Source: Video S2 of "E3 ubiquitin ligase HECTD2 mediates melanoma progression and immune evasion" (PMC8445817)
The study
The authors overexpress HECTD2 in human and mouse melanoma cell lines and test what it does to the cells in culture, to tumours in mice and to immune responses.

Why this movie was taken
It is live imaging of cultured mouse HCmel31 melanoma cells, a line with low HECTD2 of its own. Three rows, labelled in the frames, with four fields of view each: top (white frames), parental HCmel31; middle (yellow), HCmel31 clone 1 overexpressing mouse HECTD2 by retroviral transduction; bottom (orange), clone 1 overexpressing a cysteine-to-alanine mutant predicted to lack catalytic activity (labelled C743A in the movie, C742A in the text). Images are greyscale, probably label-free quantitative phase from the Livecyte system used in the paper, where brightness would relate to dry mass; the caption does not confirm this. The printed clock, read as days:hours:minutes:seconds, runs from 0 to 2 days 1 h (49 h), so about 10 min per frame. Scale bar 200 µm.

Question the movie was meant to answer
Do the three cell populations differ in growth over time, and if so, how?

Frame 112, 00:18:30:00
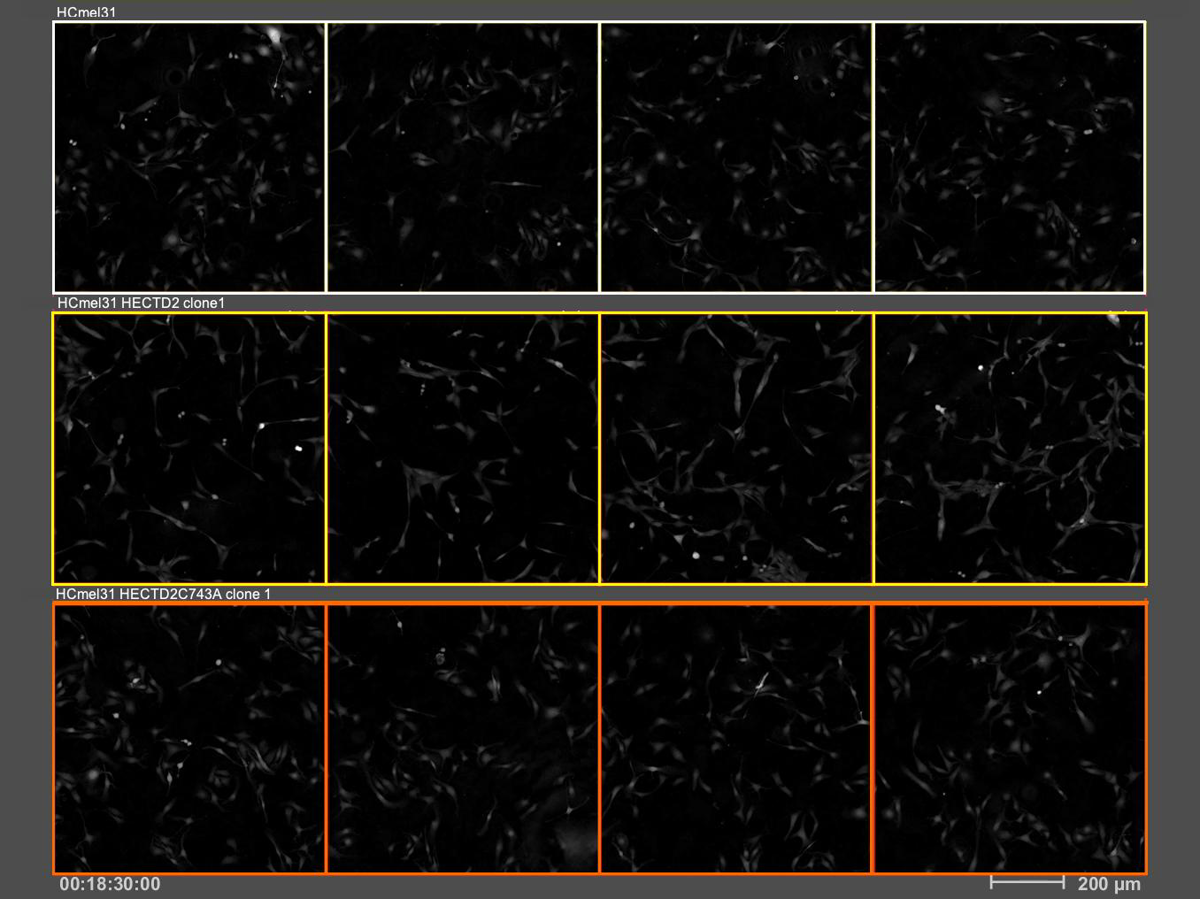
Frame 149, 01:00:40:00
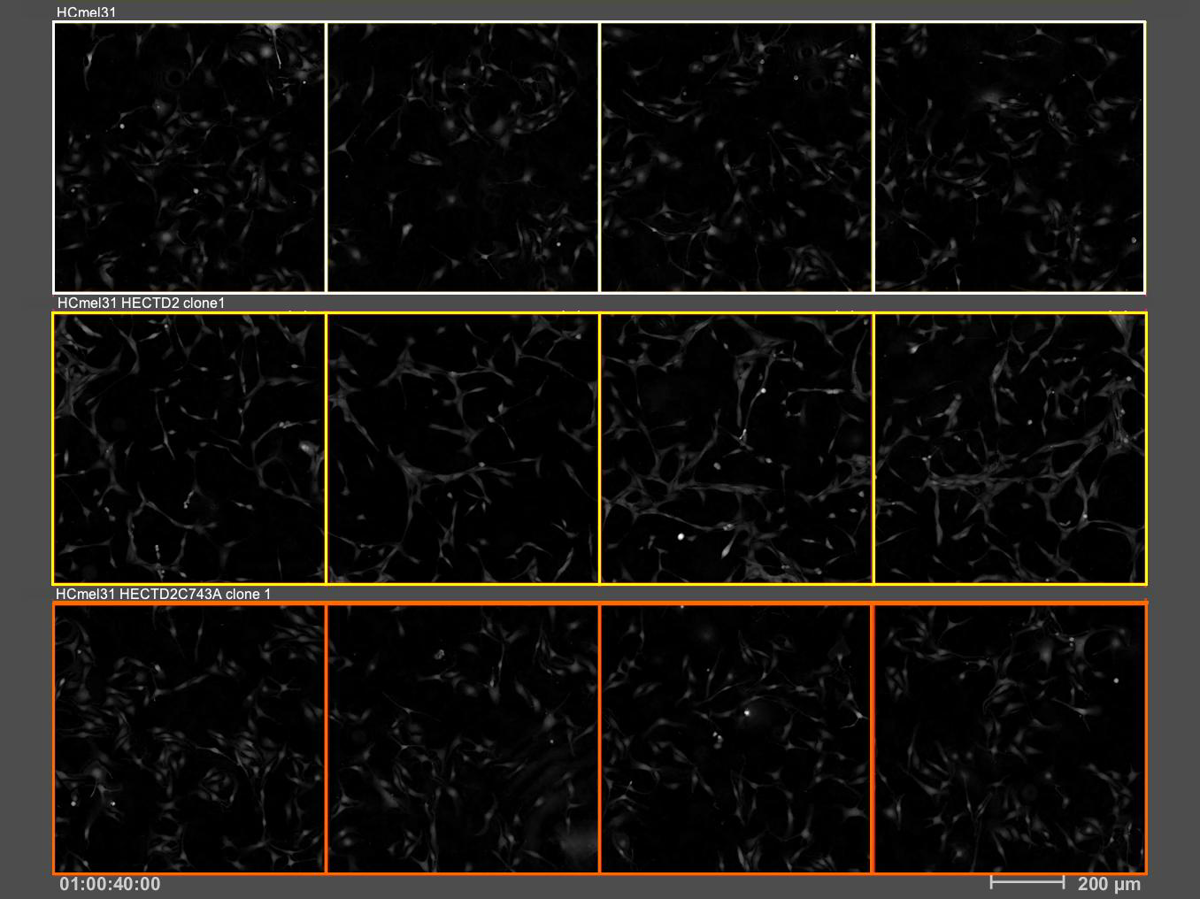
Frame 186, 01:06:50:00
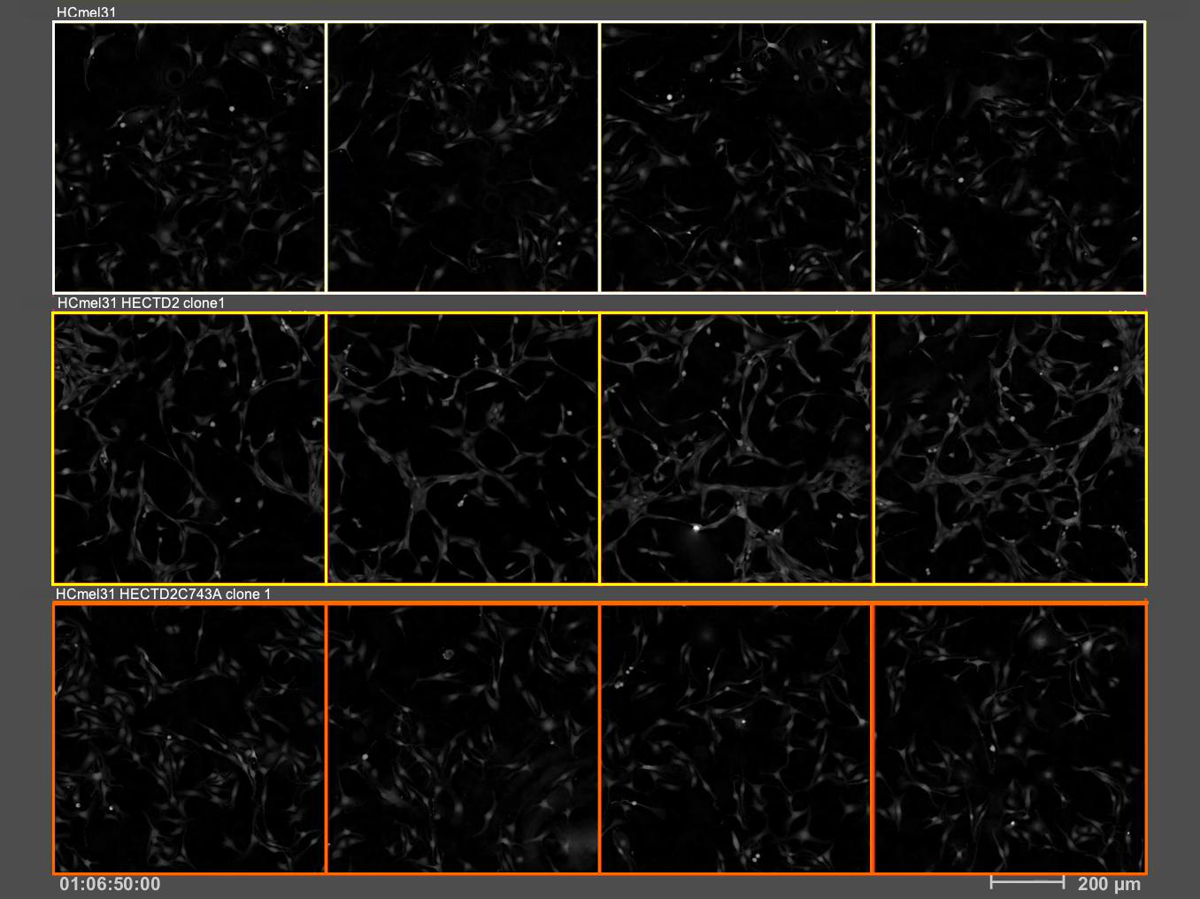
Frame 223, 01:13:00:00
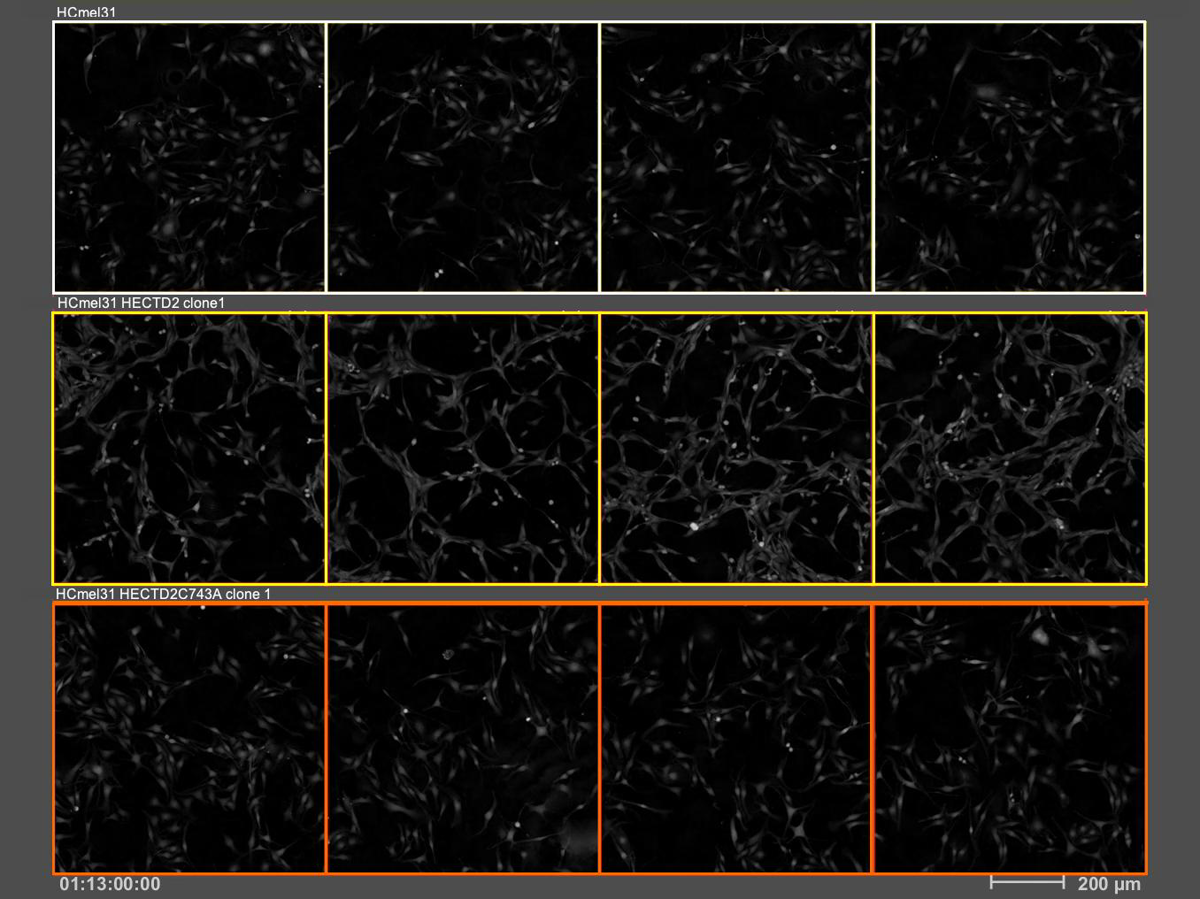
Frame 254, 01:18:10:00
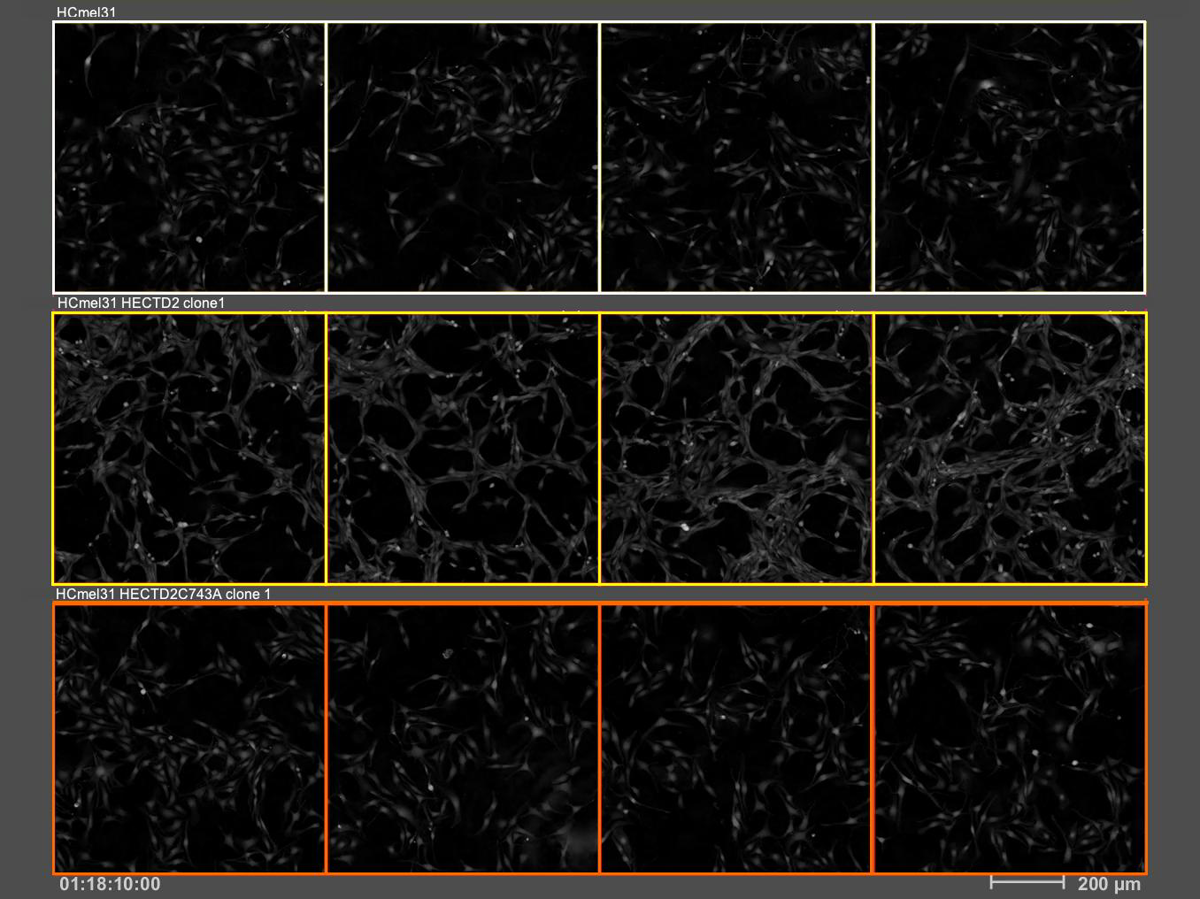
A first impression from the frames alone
Only cells with active HECTD2 assemble into a branched, gap-enclosing cord network. Seen: process-to-process contacts from about 12 h become multicellular cords by about 25 h and broad bands by about 42 h. Parental and C743A cells stay as spindles in loose streams. The sparser first and second HECTD2 fields also form cords, so high density alone is unlikely to explain them. At about 18 h, when the three rows have similar signal, HECTD2 cells are already more connected. Inference: catalytic HECTD2 may change cell-cell adhesion, contractility or matrix as well as growth, giving a network that resembles tube-like networks described for other aggressive melanoma cultures. Only one clone per construct is shown, so a clonal trait is an equal rival.

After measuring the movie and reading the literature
One HECTD2 melanoma clone joins into cell cords
In one movie, mouse melanoma cells of a single clone carrying extra active HECTD2 join into a net around empty gaps in 4 of 4 fields within two days, while none of 8 fields of parent cells or of a predicted-inactive version does; why they join has not been tested.

First, what cannot be said: that HECTD2 causes the network. Only clone 1 is filmed; clone 2, an inducible pool and any blocking test are missing, and the human movie goes the other way.

The network itself is real in 4 of 4 clone 1 fields and absent from 8 of 8 control fields. By 42 h the largest connected piece holds 92-99% of the cell area, against 10-17% in parental and mutant fields. At equal coverage, from 0.14 to 0.33, all four clone 1 fields exceed every available control field. Close views show long flat cells meeting end to end, then thickening into bands around rounded gaps; parental cells, with bright centres, gather in loose streams.

Several measurements narrow this. At 12 h the rows overlap; at 18.7 h three of four fields stand out. Shuffled objects connect at least as well in 15 of 16 tests, branch density at matched coverage is lower, and void statistics are alike. Enclosed gaps separate only above coverage 0.28. Clone 1 signal doubles in 13-16 h against 34-48 h in controls, and its dense mesh lies beyond any control coverage. So the safe wording is 'longer, joined cell groups, amplified by fast growth', not attraction or active gap-keeping.

The paper's proteomics of this clone gives a plausible state. Pigment-cell proteins almost vanish; collagen IV alpha2 rises 35-fold, perlecan 19-fold, laminin gamma1 16-fold, fibronectin and connexin 43 11-fold. These could support cords, but nothing was blocked, and COL4A1 knockdown did not stop networks in another system.

Active HECTD2 as driver is favoured by the networkless mutant clone and by clone 2 shifting the same way in size and growth. Against it, clone 2 is far milder at similar mRNA, two other mouse lines show no Ptgs2 rise, and IGR-1 parental cells are at least as connected as IGR-1 with HECTD2. A dedifferentiated subclone fits about as well; a foreign line is unlikely, given reported verification, but not excluded.

The source uses Video S2 only for growth and mentions morphology as cell size. Nearest opened work is PMC5698427; new here is a network in a HECTD2 clone with no gel reported.

Decisive test: film clone 2, C742A clone 2 and inducible pools to equal coverage, then block integrins or myosin. If clone 2 forms no cords, this is a clone 1 trait.

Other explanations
1. Clonal trait or identity artefact, i.e. a pre-existing dedifferentiated subclone or a foreign mouse line (0.45, mostly subclone). For: clone 2 has close Hectd2 mRNA (about 5.3 vs 5.6 log10) but cell area about 905 against 560 square microns, parent 990; extra HECTD2 raises Ptgs2 a million-fold in HCmel31 but not in BrafV600E or B16, although those lines already express HECTD2; near-total pigment-protein loss; no network gain in IGR-1. Against: murine lines reported verified for origin; tumours grew in B6 mice, but also in immunodeficient mice, so this is weak; clone 2 partly shares the change. Not resolvable here.
2. Growth and density alone (0.15 as whole cause). For: null not exceeded, gap counts overlap until coverage 0.28, dense mesh only above control coverage. Against: sparser start; 4 of 4 fields more connected than every available control field at coverage 0.14-0.33.
3. Segmentation bias from dim margins of control cells, so contacts are missed (0.1 as main cause). For: parental cells have bright centres and dim edges. Against: same direction at the lowest threshold; cords plain by eye.
4. Well or coating difference (0.05): probably one well per row; cannot be excluded.
5. Vasculogenic mimicry in the strict sense: not tested (no lumen, flow or endothelial assay); resemblance only.
These overlap and are not meant to sum to one.

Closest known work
Nearest opened: PMC5698427. Same: cancer cells form multicellular networks, COL4A1 and LAMC2 rise, beta1 integrin needed; it also states that aggressive melanoma lines intrinsically form networks on Matrigel or collagen I. Differs: supplied matrix, no HECTD2; COL4A1 or LAMC2 knockdown did not block the networks, which counts against a simple matrix cause here.
PMC8445817 (source, opened): same cells; growth, size, marker loss, fibronectin; no network.
PMC12849159 (opened): thrombomodulin raises melanoma networks on Matrigel via FAK and ezrin; Thbd is 4.8x up in clone 1 (one peptide). Differs: supplied Matrigel, human lines.
PMC11256191 (opened): engineered-matrix melanoma vascular mimicry.
PMC8739985 (opened in part): HECTD2 promotes proliferation and migration in renal cancer, abstract graphic lists EMT; no network in the passages read.
PMC8254274 and PMC8899909: abstracts only, leads.
Left as new: a network in a HECTD2-expressing melanoma clone with no supplied gel reported. I found no paper linking HECTD2 to networks, within open-access titles and abstracts.

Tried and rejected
Attraction beyond chance: shuffled null not exceeded in 15 of 16 HECTD2 tests. More branching at matched coverage: branch density is lower. More enclosed gaps at matched coverage: not separated below 0.28. Larger voids, higher lacunarity, more stable positions: no clear difference. Gaps actively kept open: only modestly emptier than the field average. Separation at 12 h: rows overlap. Generality in IGR-1: rejected, direction reversed. Cadherin gain and foreign MHC haplotype: no listed entries found; a keyword miss is weak evidence.

